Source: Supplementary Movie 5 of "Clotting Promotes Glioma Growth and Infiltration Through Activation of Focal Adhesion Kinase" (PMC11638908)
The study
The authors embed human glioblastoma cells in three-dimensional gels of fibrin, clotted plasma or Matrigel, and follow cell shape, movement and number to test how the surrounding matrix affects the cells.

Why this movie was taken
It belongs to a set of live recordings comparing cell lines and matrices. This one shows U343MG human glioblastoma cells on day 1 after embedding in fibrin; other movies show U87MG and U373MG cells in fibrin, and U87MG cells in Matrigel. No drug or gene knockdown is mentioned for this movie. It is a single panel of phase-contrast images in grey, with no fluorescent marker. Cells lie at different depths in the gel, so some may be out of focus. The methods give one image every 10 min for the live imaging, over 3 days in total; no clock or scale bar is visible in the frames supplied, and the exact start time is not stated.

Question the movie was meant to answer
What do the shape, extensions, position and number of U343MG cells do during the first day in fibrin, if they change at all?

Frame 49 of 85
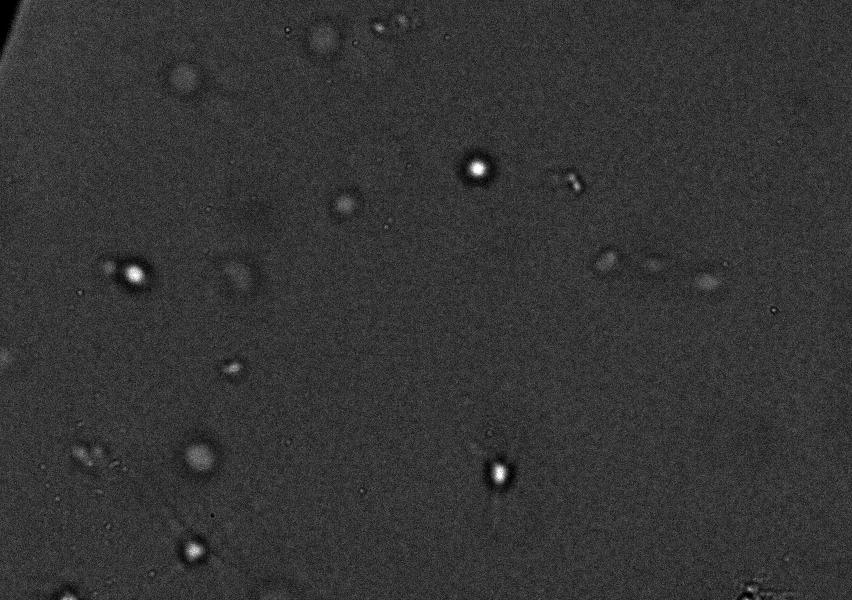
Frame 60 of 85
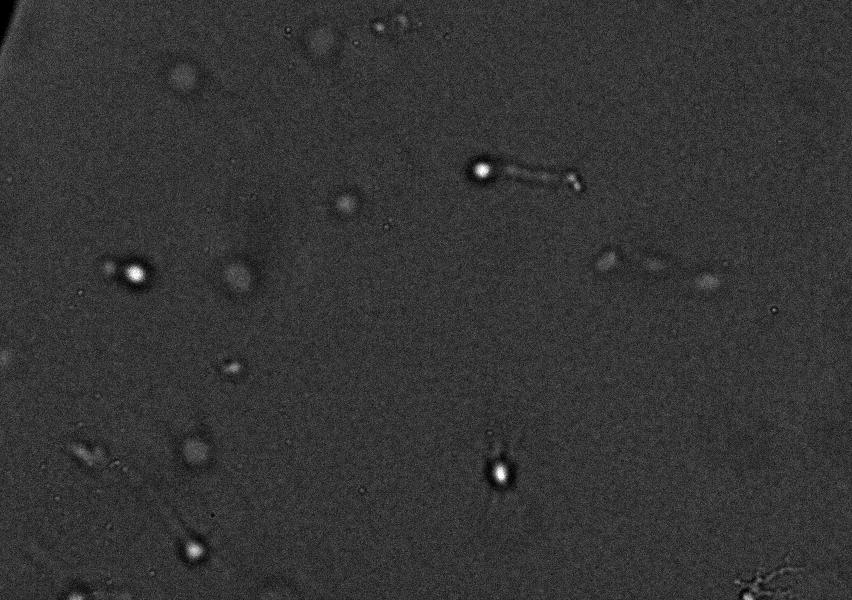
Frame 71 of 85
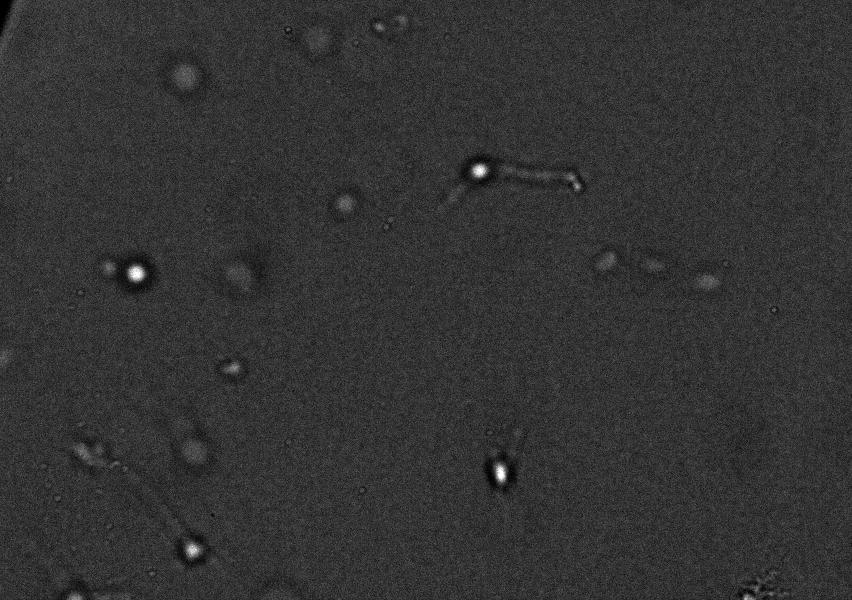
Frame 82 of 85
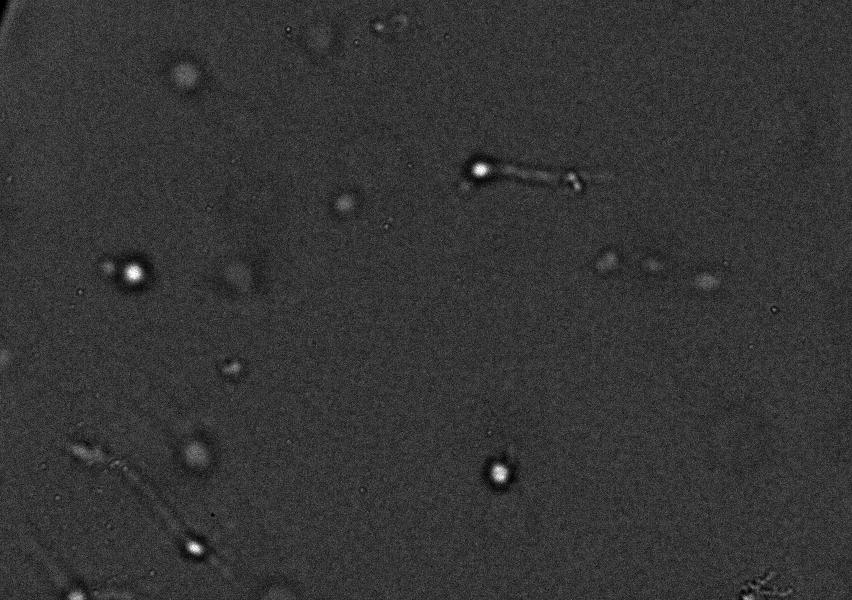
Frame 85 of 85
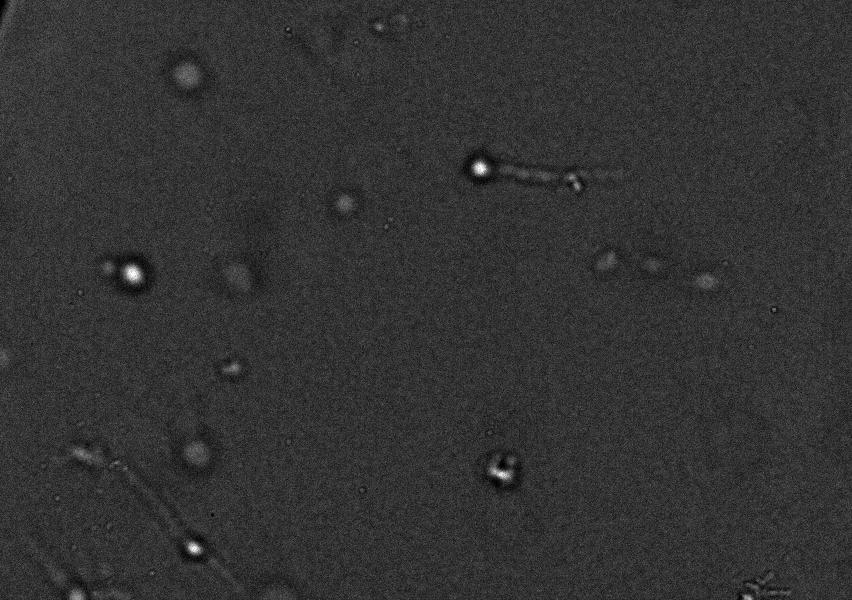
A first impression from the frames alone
The irregular cluster changes from two side-by-side lobes to an elongated body as the process becomes traceable to it. Seen: the cluster keeps a nearly constant two-lobed form from frame 1 to about 49. It then grows more slanted and elongated (58-65), rearranges its lobes (68-71) and stays mostly elongated to 85, roughly along the line of the incoming process, which becomes traceable nearly to it over the same period. Inference: the process may pull on or engulf part of the cluster, or the cluster may be a living cell that responds or even sends out part of the process. The long quiet period followed by change at process arrival makes independent wobble less attractive.

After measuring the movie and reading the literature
Thin cell arm reaches a still lumpy cluster
One lumpy cluster beside a brain tumour cell looks almost unchanged for about eight hours (if frames are 10 min apart), then changes shape after the cell's thin arm has grown close to it; whether the arm merely runs over the cluster or acts on it cannot be told.

What cannot be tested comes first: this one-plane phase-contrast movie cannot show contact, depth, viability or which body owns the process. This is one event, in 1 of 8 lumpy bodies measured, and no comparable event was found in four other movies, two of them only glanced at.

A U343MG cell at lower left faces a small irregular cluster about 100 pixels away, with tiny beads between. The first reader's observation holds. The cluster's image correlates with its early mean at 0.979 (sd 0.003), then departs for good at frame 48-51 and falls to 0.70 at frame 65. It lengthens and tilts from about 5 to about 35 degrees. Allowing each body to shift freely, the cluster drops to 0.82 while the other seven stay at or above 0.91, so drift and focus are unlikely, although some uncontacted bodies also decline slowly.

The process comes near first by one measure: a ridge near the cluster is seen from about frame 26 and sustained by 43, with none of three control lines passing. A second measure, scaled to the final image, puts the cluster's left lobe ahead of the stretch beside it (frame 53 against 60-61). The order is supported, not proven.

The best reading is that the process tip grows over or into a mostly passive cluster. Subtracting the early image leaves one bright ridge running from the cell through the cluster and faintly beyond. At frames 66-68 the three original bright spots are back within a pixel, with a new stripe below. A second process in the same movie reaches a debris body and emerges on its far side.

Two measurements weaken this. Change inside the cluster is two to three times stronger than along its process, whereas in the second contacted body it is about half. The cluster also shifts about 1.7 pixels upward relative to specks at frames 65-80, then partly returns. So a living cell in the cluster, or the process acting on it, remains possible. Pull is not favoured: the shift is not toward the cell and nearby beads do not move differently. I put overlay or invasion by the tip at 45%, a living cluster at 25%, pull or uptake at 22%, and focus at 8%.

The source paper describes extensions that grow and retract and U343MG as least invasive; a fixed panel shows thin processes near small bodies, and no passage found mentions this event. Uptake by cancer cells is known. Labelled cells, a z-stack and a viability dye would settle it.

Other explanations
1. The cluster contains a living cell that remodels or sends out part of the link. About 25%. For: strong, fluctuating residual inside the cluster, the template timing in a check, and only 1 of 2 contacted bodies changing. Against: about eight quiet hours, and the proximal process appears first from the lower cell.
2. The process attaches and pulls on or takes up part of it. About 22%. For: change follows process approach; upward shift of about 1.7 px relative to specks; right lobe loses 10-13 grey levels. Against: spots back in place at 66-68, shift partly reverses, the shift is up rather than toward the cell at lower right, and the neighbouring bead group does not move differently from the specks. The bead group's correlation does fall from 0.93 to 0.57, which may be the process overlying it.
3. Focus or drift. About 8%. For: about 18 px drift in the first frames; slow decline also in uncontacted bodies ('top' reaches 0.92, onset frame 40; mid body 0.97, onset 76). Against: 0 of 7 other bodies fall below 0.91 while the target reaches 0.82.

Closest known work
Nearest opened: PMC11638908 (source, passages): same cells and matrix, extensions growing and retracting; no contact with a cluster described.
PMC6695441 (opened, passages): uptake of dead or living cells by non-professional phagocytes, including cancer cells, using dyes; not by a long process in fibrin, and uptake is not shown here.
PMC6342997 (opened, passages): cancer cells moving along fibroblast protrusions in collagen, citing pulling of cancer cells by fibroblasts; different cells.
PMC11119757 (opened, passages): review of phagocytosis in glioblastoma, the passages seen mainly on macrophages.
PMC9277150, PMC7881116 (search abstracts only): tumour microtubes linking glioma cells.
Left as new: one example of a U343MG process reaching a previously static cluster in fibrin, followed by change in the cluster's image.

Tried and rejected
First registration call failed and a first crop missed the cluster. A fixed lateral template suggested arrival at frames 50-60, with the cluster's left lobe first; a ridge measure free to move sideways saw the process nearby from about frame 26. The two disagree on order, so order is supported, not proven. Focus and drift made unlikely by seven other bodies. Pure overlay by a uniform thin process is not sufficient. The blob-shape measure includes the process, so it cannot alone prove a change of the cluster.

